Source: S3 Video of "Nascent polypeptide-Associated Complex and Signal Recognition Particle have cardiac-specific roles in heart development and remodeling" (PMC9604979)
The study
The authors use RNAi to knock down subunits of the Nascent polypeptide-Associated Complex (NAC) and the Signal Recognition Particle in the developing Drosophila heart, and examine heart structure and function. bicaudal (bic) encodes the beta subunit of NAC.

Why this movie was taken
It is the bic-RNAi member of a set with a control (S1 Video) and a Nacα knockdown (S2 Video). Hand4.2-GAL4, active in the heart tube, pericardial cells and wing hearts, drives the RNAi. A heart-specific enhancer drives a red fluorescent protein (tdtK, tandem Tomato), shown in grey. One living pupa is filmed, collected as a white pupa and laid dorsal side up. In pupae the larval aorta (anterior) and larval heart (posterior), separated by internal valves, normally remodel into the adult heart. Single panel. Images were taken every 2 min from about 6–8 h after puparium formation; imaging lasted about 80 h at about 18–23 °C, which may slow development. The caption mentions timestamps, but none is visible in the two frames seen. No scale given.

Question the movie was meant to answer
What happens to the heart tube during pupal remodeling when bic is knocked down in the heart?

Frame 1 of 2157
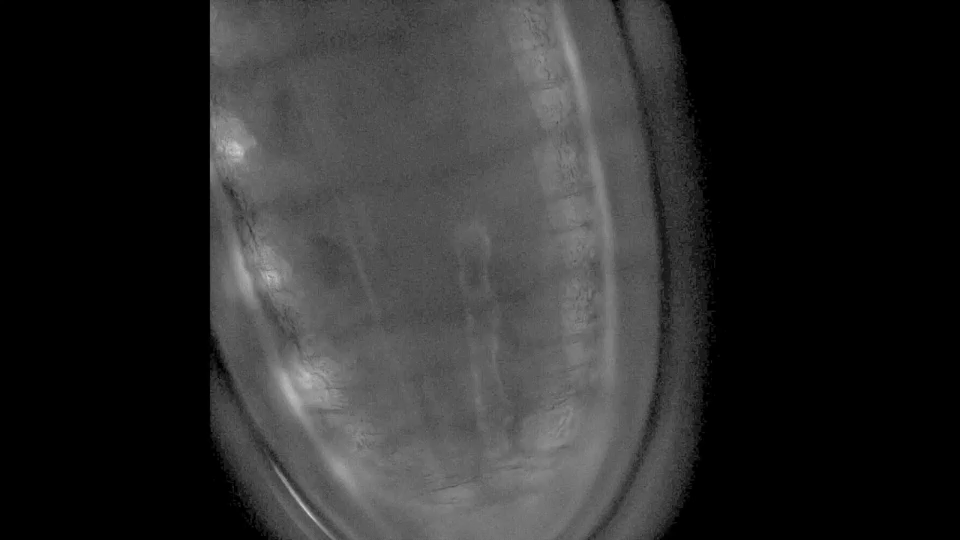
The Drosophila heart is a simple tube along the dorsal midline, built from two rows of contractile cardiomyocytes around a lumen and flanked by pericardial cells. In the larva, a wide posterior heart chamber draws in haemolymph through ostia and pumps it forward through a valve into the narrower aorta. In normal pupae, ecdysone reprograms this tube: the posterior-most cardiomyocytes are lost, while much of the abdominal aorta widens and gains ostia, becoming the adult heart. This needs heavy synthesis of new proteins. NAC binds nascent chains at the ribosome exit and helps direct them to the right compartment, so bic-RNAi tests whether cardiomyocytes can remodel, or even survive, without normal levels of its beta subunit.

At this early stage, the tube is still present. Two thin, roughly parallel tdtK-labelled walls enclose a darker lumen near the rounded, probably posterior, end of the pupa, and they meet in an arch at their forward end, possibly the valve region. This is probably the larval heart chamber. The aorta ahead of it cannot be traced, perhaps because it is dim or out of focus, so its absence cannot be inferred. Signal in the wall is weak against the surrounding body tissue, and one still cannot show whether the heart is beating.

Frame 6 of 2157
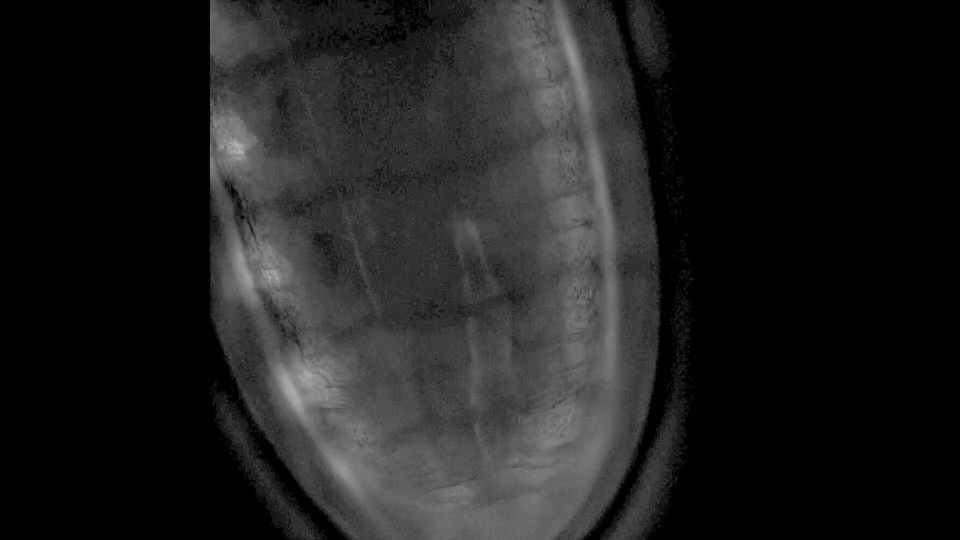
The heart tube is still intact, and its cardiomyocytes have probably been caught in a different phase of contraction rather than having begun to remodel. The tdtK-labelled walls now converge more tightly at the forward arch, while midway along the chamber they lie farther apart than before, although the flanking body wall and segment boundaries have hardly moved. That points to a local change in the tube rather than a shift of the animal. Ten minutes is short for ecdysone-driven reshaping, whereas a beating larval heart changes diameter within a second, so frames taken every 2 min would catch it at arbitrary phases. A small tilt or focus change could also contribute, so beating is a guess here.

The walls fade toward the rear, but this is weak evidence of cell loss because the surrounding tissue signal has also fallen. No effect of bic knockdown on tube survival can yet be read.

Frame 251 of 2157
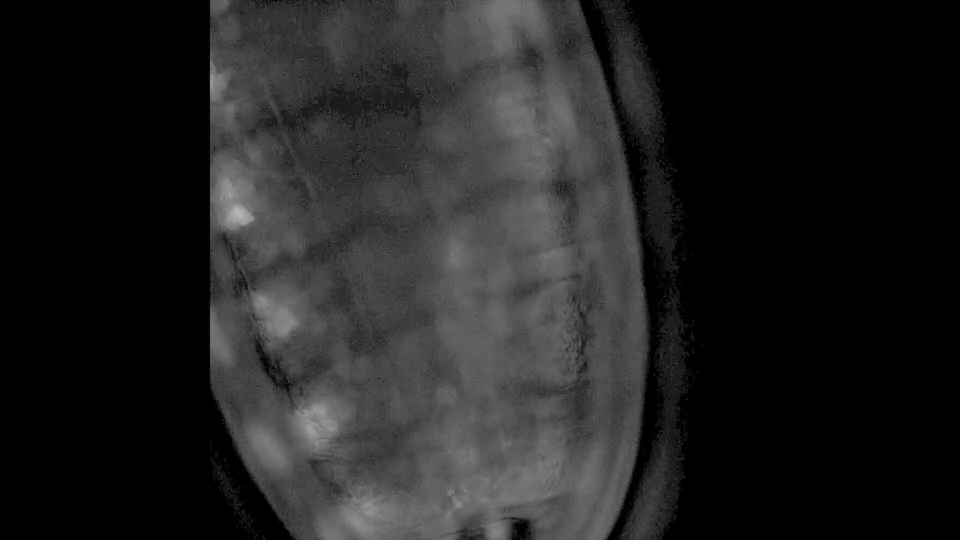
The larval heart chamber has dropped out of view by roughly 11–13 h after puparium formation, going by the on-screen clock, but this does not yet show that its cardiomyocytes have died. For about the first two hours its tdtK-labelled walls stay visible, drawing together and apart from view to view, and a short streak appears one segment ahead, where the aorta lies in the control pupa. Both fade at about 6–8 h while the body is almost still, so movement alone does not explain it. A blurred trace of the tube comes and goes over the next few hours, so the first fading was not complete destruction. Now only a diffuse patch of signal lies near the midline.

The control pupa keeps a bright, walled chamber until its body pulls forward at pupation, so the tube here dims unusually early. Lower tdtK or early cardiomyocyte failure under bic knockdown would fit. However, the surrounding tissue has become hazier and lumpier, probably as the larval fat body starts to break up, which normally shows by about 10 h (PMC8464599), and that scatters light over the heart. The animal also slides rearward in steps after the first fade, which may blur the later traces.

The movie's "Anterior" label supports the earlier posterior assignment of this chamber.

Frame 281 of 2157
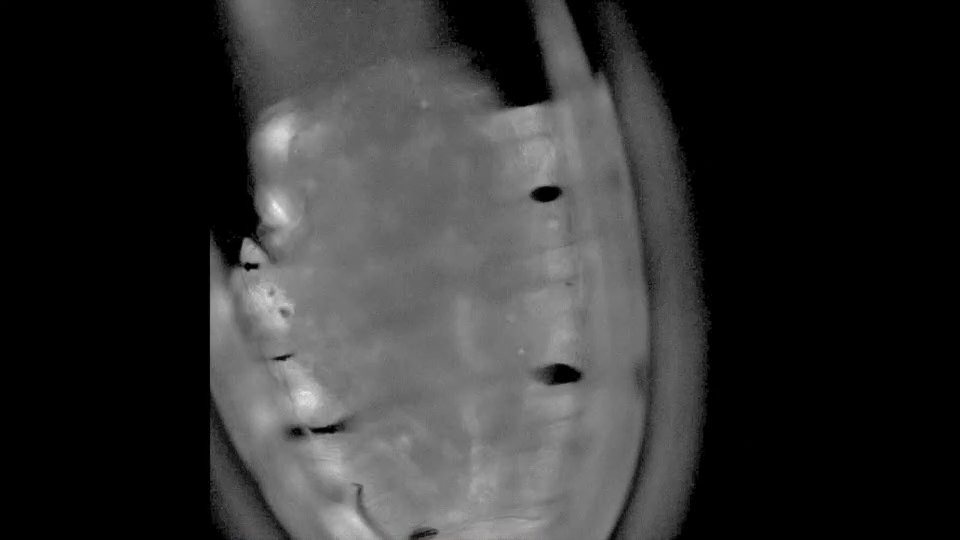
The pupa is undergoing pupation, the abrupt contraction that normally everts the head. In the first 10 min or so, the body pulled forward from the posterior end of the puparium, opening a wide gap behind and beside it. By the next 10 min it had been thrust back to fill that end, and a gap opened ahead. Its front margin then moved rearward and had nearly settled by the end.

In other work, abdominal muscle contractions drive this sequence, shifting gas from behind the body to the front and raising pressure to push out the head, which is out of view here. The dark pockets along the flanks are probably gas trapped against the puparium. That the sequence runs suggests the heart-targeted bic knockdown spares the body muscles and ecdysone timing it needs.

A faint, narrow streak now persists near the posterior midline, with a short curved segment just ahead of it. They may be remnants of the heart tube or patchy fat body. The control pupa is likewise left with only a faint rear trace just after pupation, and in other work all but the posterior heart is lost to imaging at about 12 h because the tube lies deeper (PMC4565115). Cardiomyocyte survival therefore remains unresolved.

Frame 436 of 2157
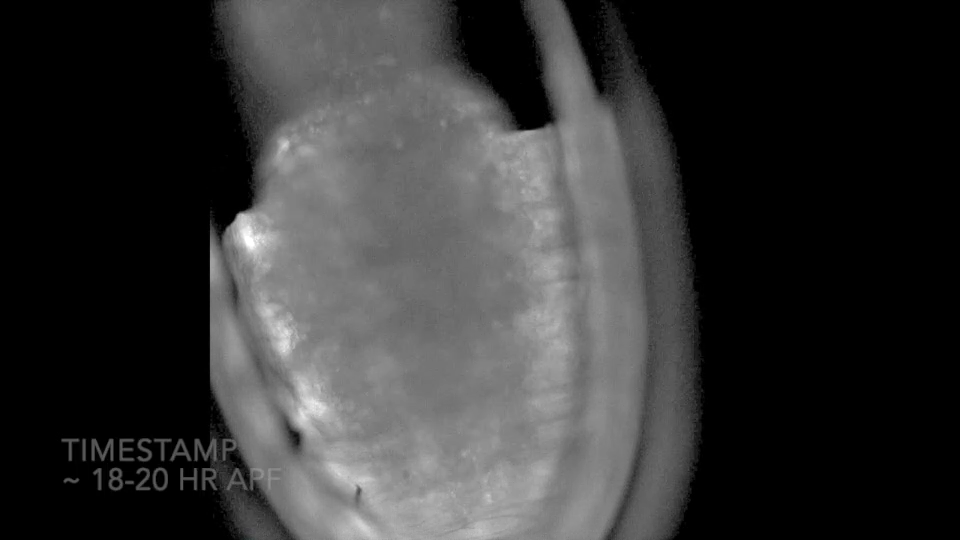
The pupa has finished the fast movements of pupation and entered a slow phase in which the larval fat body is probably coming apart into single cells. The flank pockets closed within the first hour or so as the body settled against its case, which fits trapped gas being displaced. Over the next four hours or so, to about 18–20 h after puparium formation, the smooth, rounded masses along both flanks became finely granular, and speckles appeared along the front margin and at the rear. In other work, ecdysone-induced proteases free larval fat cells from their sheets at this stage, without needing the heart.

The narrow midline streak faded over the first hour or two and no tube replaced it, leaving a darker, featureless central region. This removes the best candidate for a surviving heart from view, but it is weak evidence of cardiomyocyte death. The control pupa has also lost sight of its walled chamber by this age, keeping only a faint streak at the rear, and fat coming loose over a deeper vessel could hide a weak tdtK signal in either animal.

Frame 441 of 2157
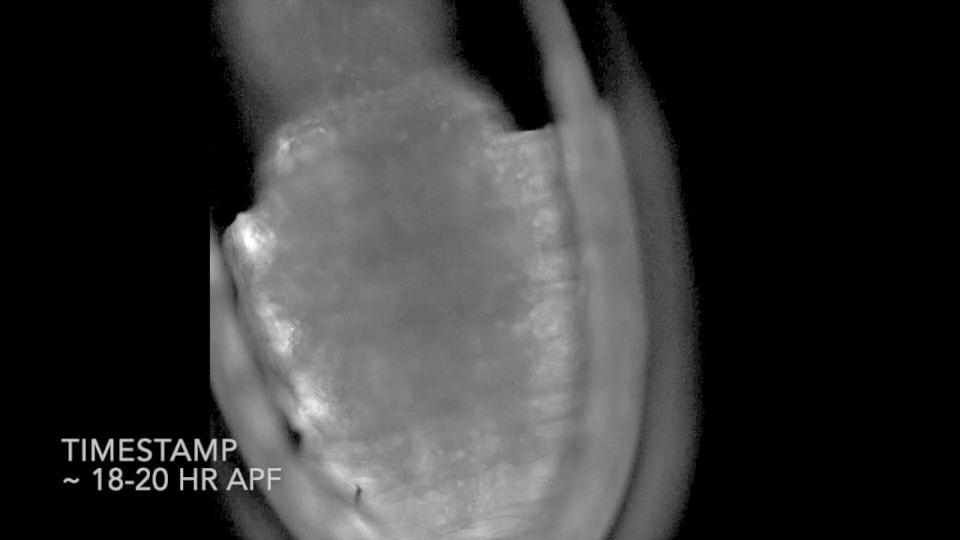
The pupa is in a quiet stretch. Its outline, the flank folds and the case hold their positions over these 10 min, while the tissue inside shifts slightly. The granules along both flanks and at the front margin have rearranged, and some on one flank now look like separate rounded bodies. This modestly supports the earlier reading that larval fat cells are coming loose, since cells still held in a sheet should keep their pattern when the body wall is still. Freed pupal fat cells swim on their own by waves of actomyosin contraction in other work (PMC12148041), so their movement is not evidence of a beating heart, and a slight focus change could mimic some of it.

No tdtK-labelled tube has returned along the midline, which remains hazy and featureless. Ten more minutes without it adds little: weak signal hidden beneath fat and early cardiomyocyte loss under bic knockdown both still fit.

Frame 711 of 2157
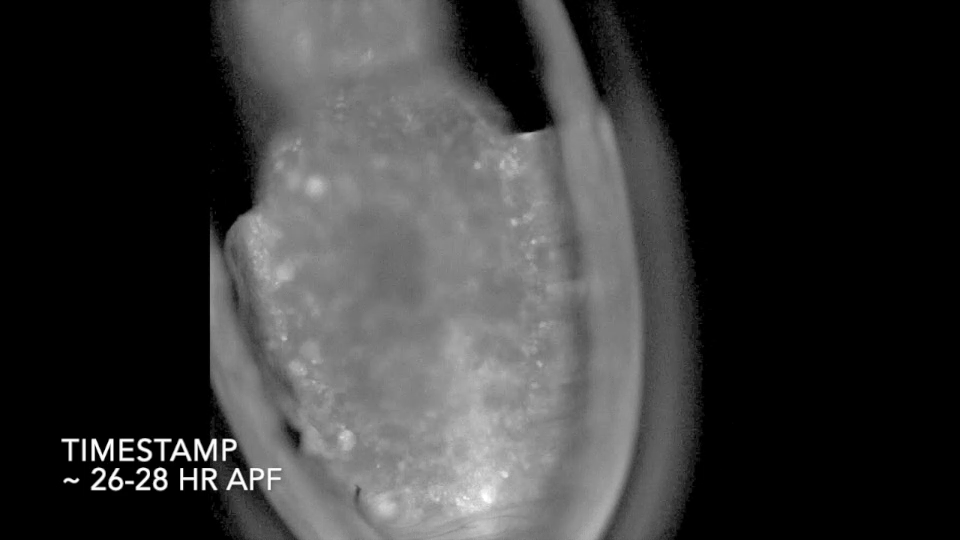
The larval fat body is now largely dispersing into loose cells, a slow change spread over these roughly 8 hours. The continuous bright bands along both flanks broke into granules and then separate rounded bodies, some lying well inside the body wall, and a mottled texture spread across the formerly featureless centre. This strengthens the earlier reading, because freed fat cells move through the haemolymph as single spheres. The case and body outline barely moved, so a whole-body shift does not explain it.

A diffuse glow also built up near the rear midline from about 22–24 h and extended forward. It has no paired walls or lumen, so it is not a recognisable heart tube. It could be pooled fat cells, gut autofluorescence, or tdtK from deeper cardiac tissue; the frames cannot separate these. The control pupa gains a similar rear midline glow, and dark ovals beside its midline, at about the same age, so neither the glow nor the dark oval ahead of it points to an effect of bic knockdown.

The control also shows no walled tube at this age, so its absence here cannot yet be read as heart loss.

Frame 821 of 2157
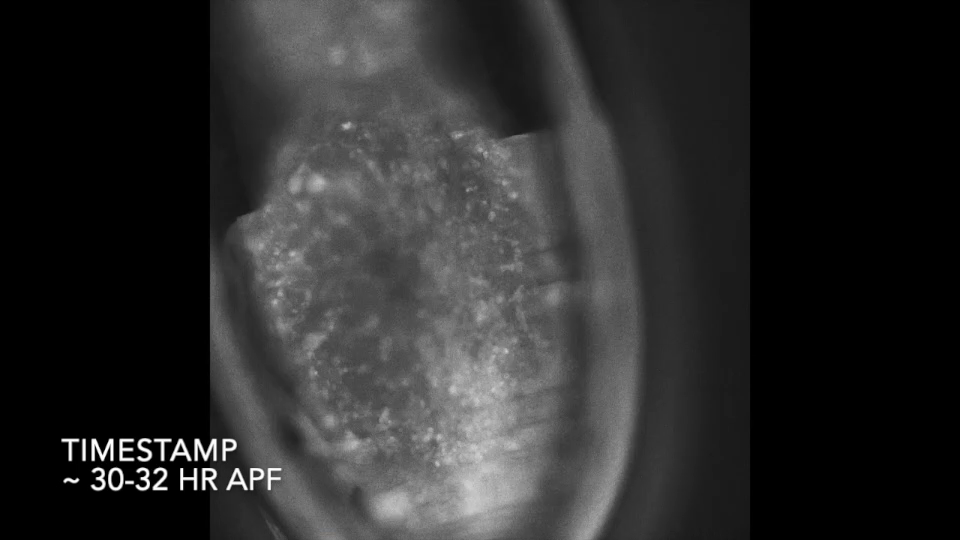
The abdomen is now filled with loose cells that keep moving, and no heart tube has reappeared among them. Much of the apparent sharpening comes from one abrupt change in exposure or contrast early on, so it should not be read as a burst of dispersal. After it, small granules along both flanks and across the centre change arrangement from view to view, while the body outline holds still. Free fat cells actively swim in random directions in other pupae, a movement not caused by muscle contractions (PMC6113741, PMC12148041), so the rearrangement needs neither a heartbeat nor body movements.

Not all of them need be fat cells, as I implied earlier. The larger rounded bodies fit that size relative to the abdomen, but the fine specks could be haemocytes or cell debris. A large pair near one front shoulder stays put, perhaps still attached.

The rear glow persists, becoming more granular and reaching further forward on one side, which favours accumulated cells over an organised tube. The control pupa has no walled tube at this age either, so the absence does not yet support cardiomyocyte loss under bic knockdown.

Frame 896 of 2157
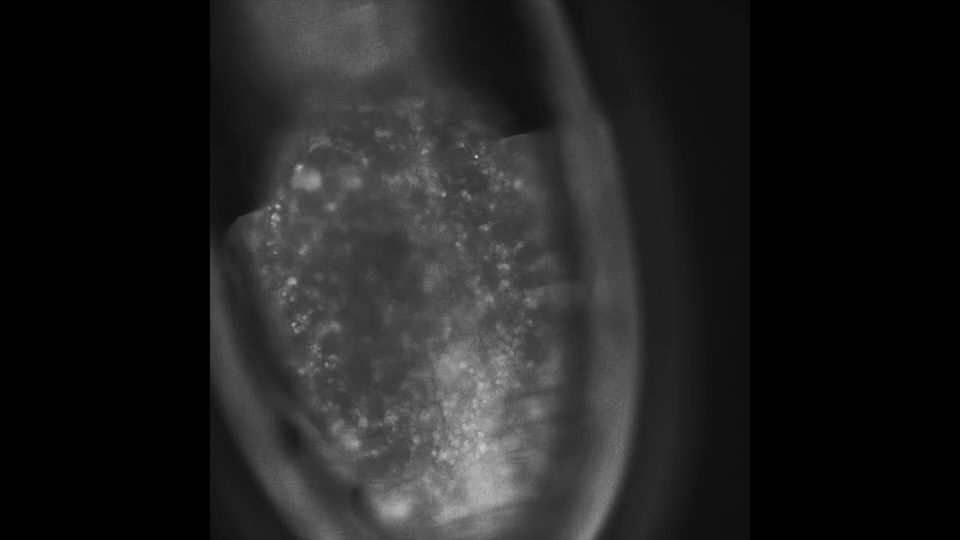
The loose cells of the abdomen keep rearranging over these roughly 2.5 hours, and no adult heart tube is taking shape among them. Small granules along both flanks regroup from view to view while the body outline holds still, with no steady direction of travel. That fits cells swimming at random, as pupal fat cells do in other work, better than flow from a pumping heart. It does not show that the heart is missing: normal hearts stop beating for most of the second day of pupal life (PMC4565115). The large mass near one front shoulder changes shape slightly but keeps its place, so it is probably still attached fat.

The glow near the rear keeps its extent, brightest at the back and fading forward, with only the grain inside it changing. It still shows no paired walls or lumen, so gathered fat or gut remain likely sources.

The control pupa shows the same loose cells and rear glow at this age, again with no walled tube. Lack of a tdtK-labelled tube here is therefore what a normal pupa would also show.

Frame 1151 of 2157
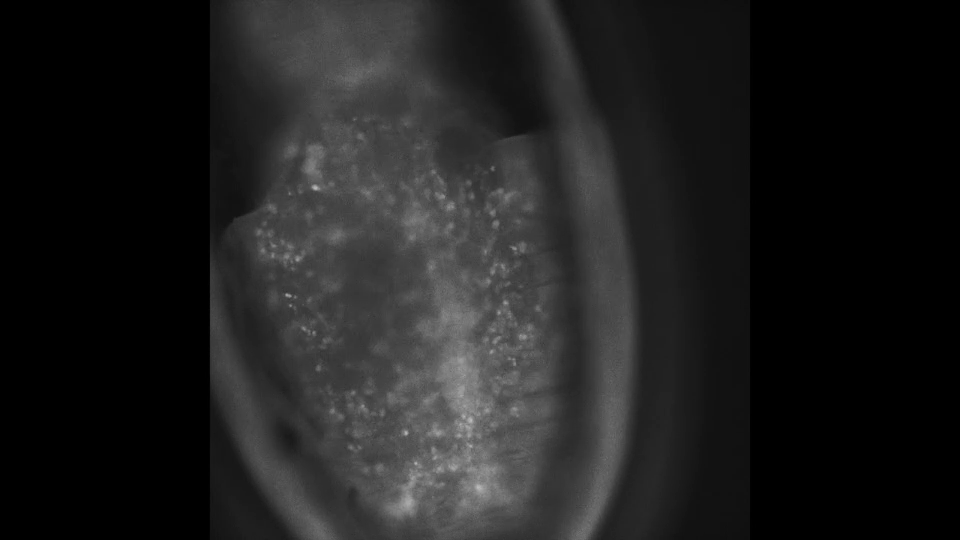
The abdomen is still full of moving loose cells, but over these roughly 8.5 hours the diffuse rear signal has narrowed into a hazy lengthwise band reaching well forward near the midline. The change is gradual: the broad rear glow thins and extends forward, and by the end a soft strip runs beside the dark central region while its rear remains patchy.

The band's position would suit a dorsal vessel at an age when normal hearts remodel, so deep or blurred tdtK-labelled cardiac tissue is possible. However, it lacks paired walls and a lumen, and fat cells collecting along the midline, or gut, could look the same. The control pupa's rear glow also forms a tapering midline band over these hours without walls, so the band is probably a normal feature of the pupal abdomen at this stage.

Along the flanks, granules keep regrouping without steady flow. This says little about the heart, which in normal pupae is silent for most of this day. A round dark space clears near one front shoulder, probably a pocket without fat cells. Heart loss under bic knockdown cannot yet be told from normal remodeling; a walled tube emerging from this band would count against it.

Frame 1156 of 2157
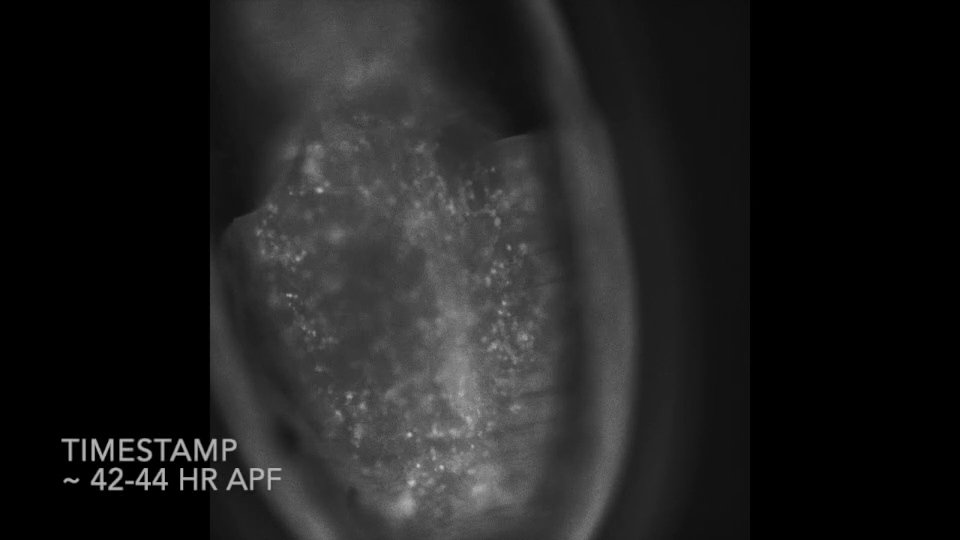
The abdomen's loose cells keep shifting over these 10 min, and no heart tube appears, although the pupa is now at about 42-44 h after puparium formation by its own clock. In other work normal cardiomyocytes are well into remodeling by then at 25 °C, but this cooler pupa may be developmentally younger than its clock suggests, and the control pupa shows no walled tube at this clock age either.

The lengthwise band holds its place beside the dark central region and looks slightly narrower and more even. That persistence fits a tissue held in place, or packed cells, better than freely moving ones, but the band still lacks walls and a lumen, so cardiac tissue, gut and gathered fat all remain possible.

The round dark space near the front shoulder also keeps its place while granules around it change, so it is not just a chance gap between moving cells. With the dark central region on the other side of the band, it may match the pair of dark spaces beside the control's midline. Flank granules regroup only locally while the body outline stays still, which again gives no sign of directed circulation. Heart loss under bic knockdown is no closer to proof.

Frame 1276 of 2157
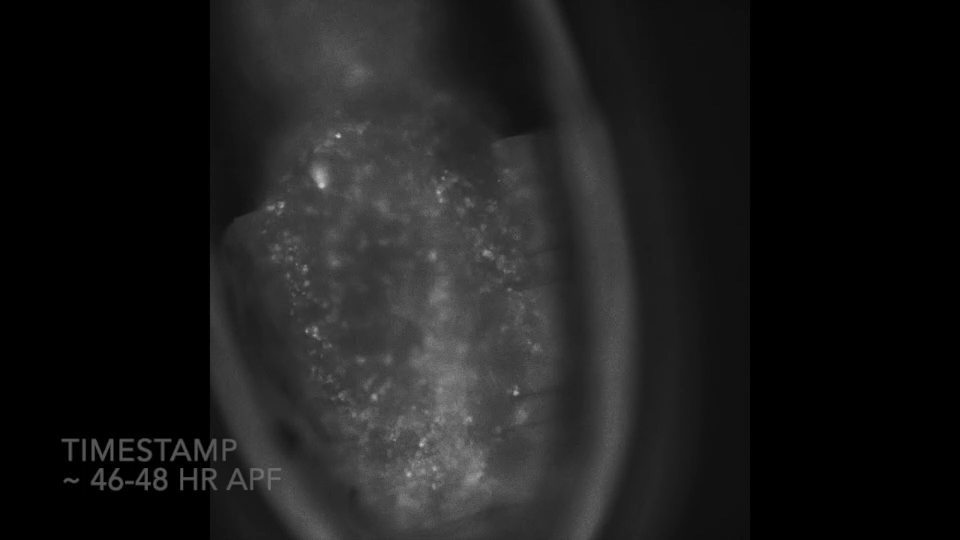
The loose cells are still being redistributed through the abdomen, and over about 4 hours they have thinned out along one flank without any heart tube forming. That flank gradually loses most of its clustered granules, leaving a sparse trail, while the opposite flank keeps a chain of them. The formerly dark central region becomes mottled with soft, rounded bodies, probably fat cells lying below the focal plane. Cells moving deeper or inward would explain both changes, though clearance of debris by haemocytes is also possible.

The lengthwise band persists but loses its even outline, becoming patchy at the front and broader and grainier toward the rear. This weakens the earlier case for a single tissue held in place and fits packed cells better, although gut or blurred cardiac tissue beneath them remains possible. No lasting paired walls or lumen are seen by about 46–48 h on the pupa's clock, but the control pupa has none at this clock age either, so this does not yet separate heart loss under bic knockdown from normal remodeling.

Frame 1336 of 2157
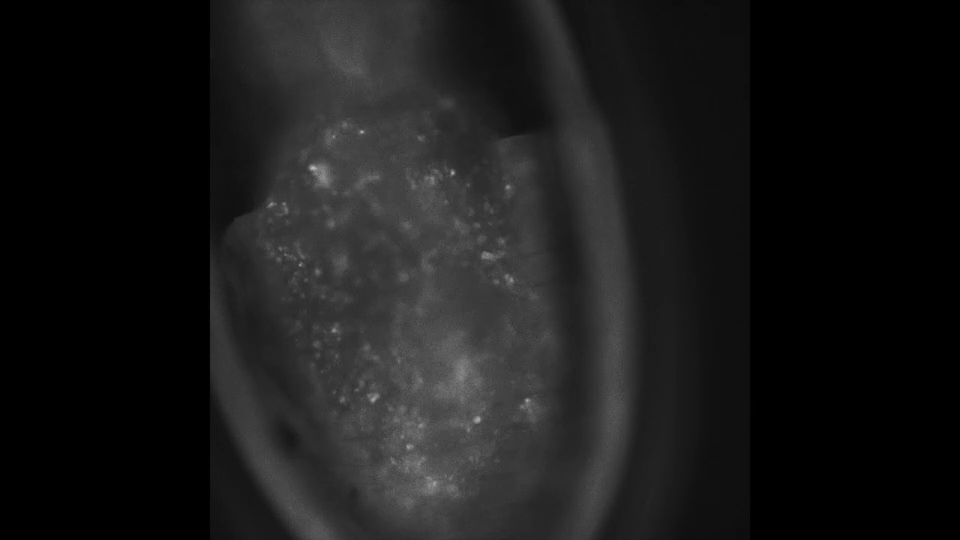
The material that made up the lengthwise band is being rearranged over these 2 hours, which makes the band less likely to be a heart. For about the first 40 min it still runs forward beside the dark central region. It then broadens and loses its front part, leaving a hazy patch in the rear half with a separate grainy cluster behind it. A heart tube is normally tethered to the dorsal body wall and should keep its line while the body outline is still, as it is here. Loose fat cells, or gut shifting beneath them, fit better, although cells sliding over a fixed, dim tube could also mask it.

Soft, rounded bodies, probably fat cells, increasingly mottle the central region, while the rear part of one flank loses most of its granules. The mass near the front shoulder changes shape but stays put, so it still looks attached. The control pupa's midline glow also shortens and broadens at about this age without walls, so the rearrangement alone is no sign of heart loss under bic knockdown.

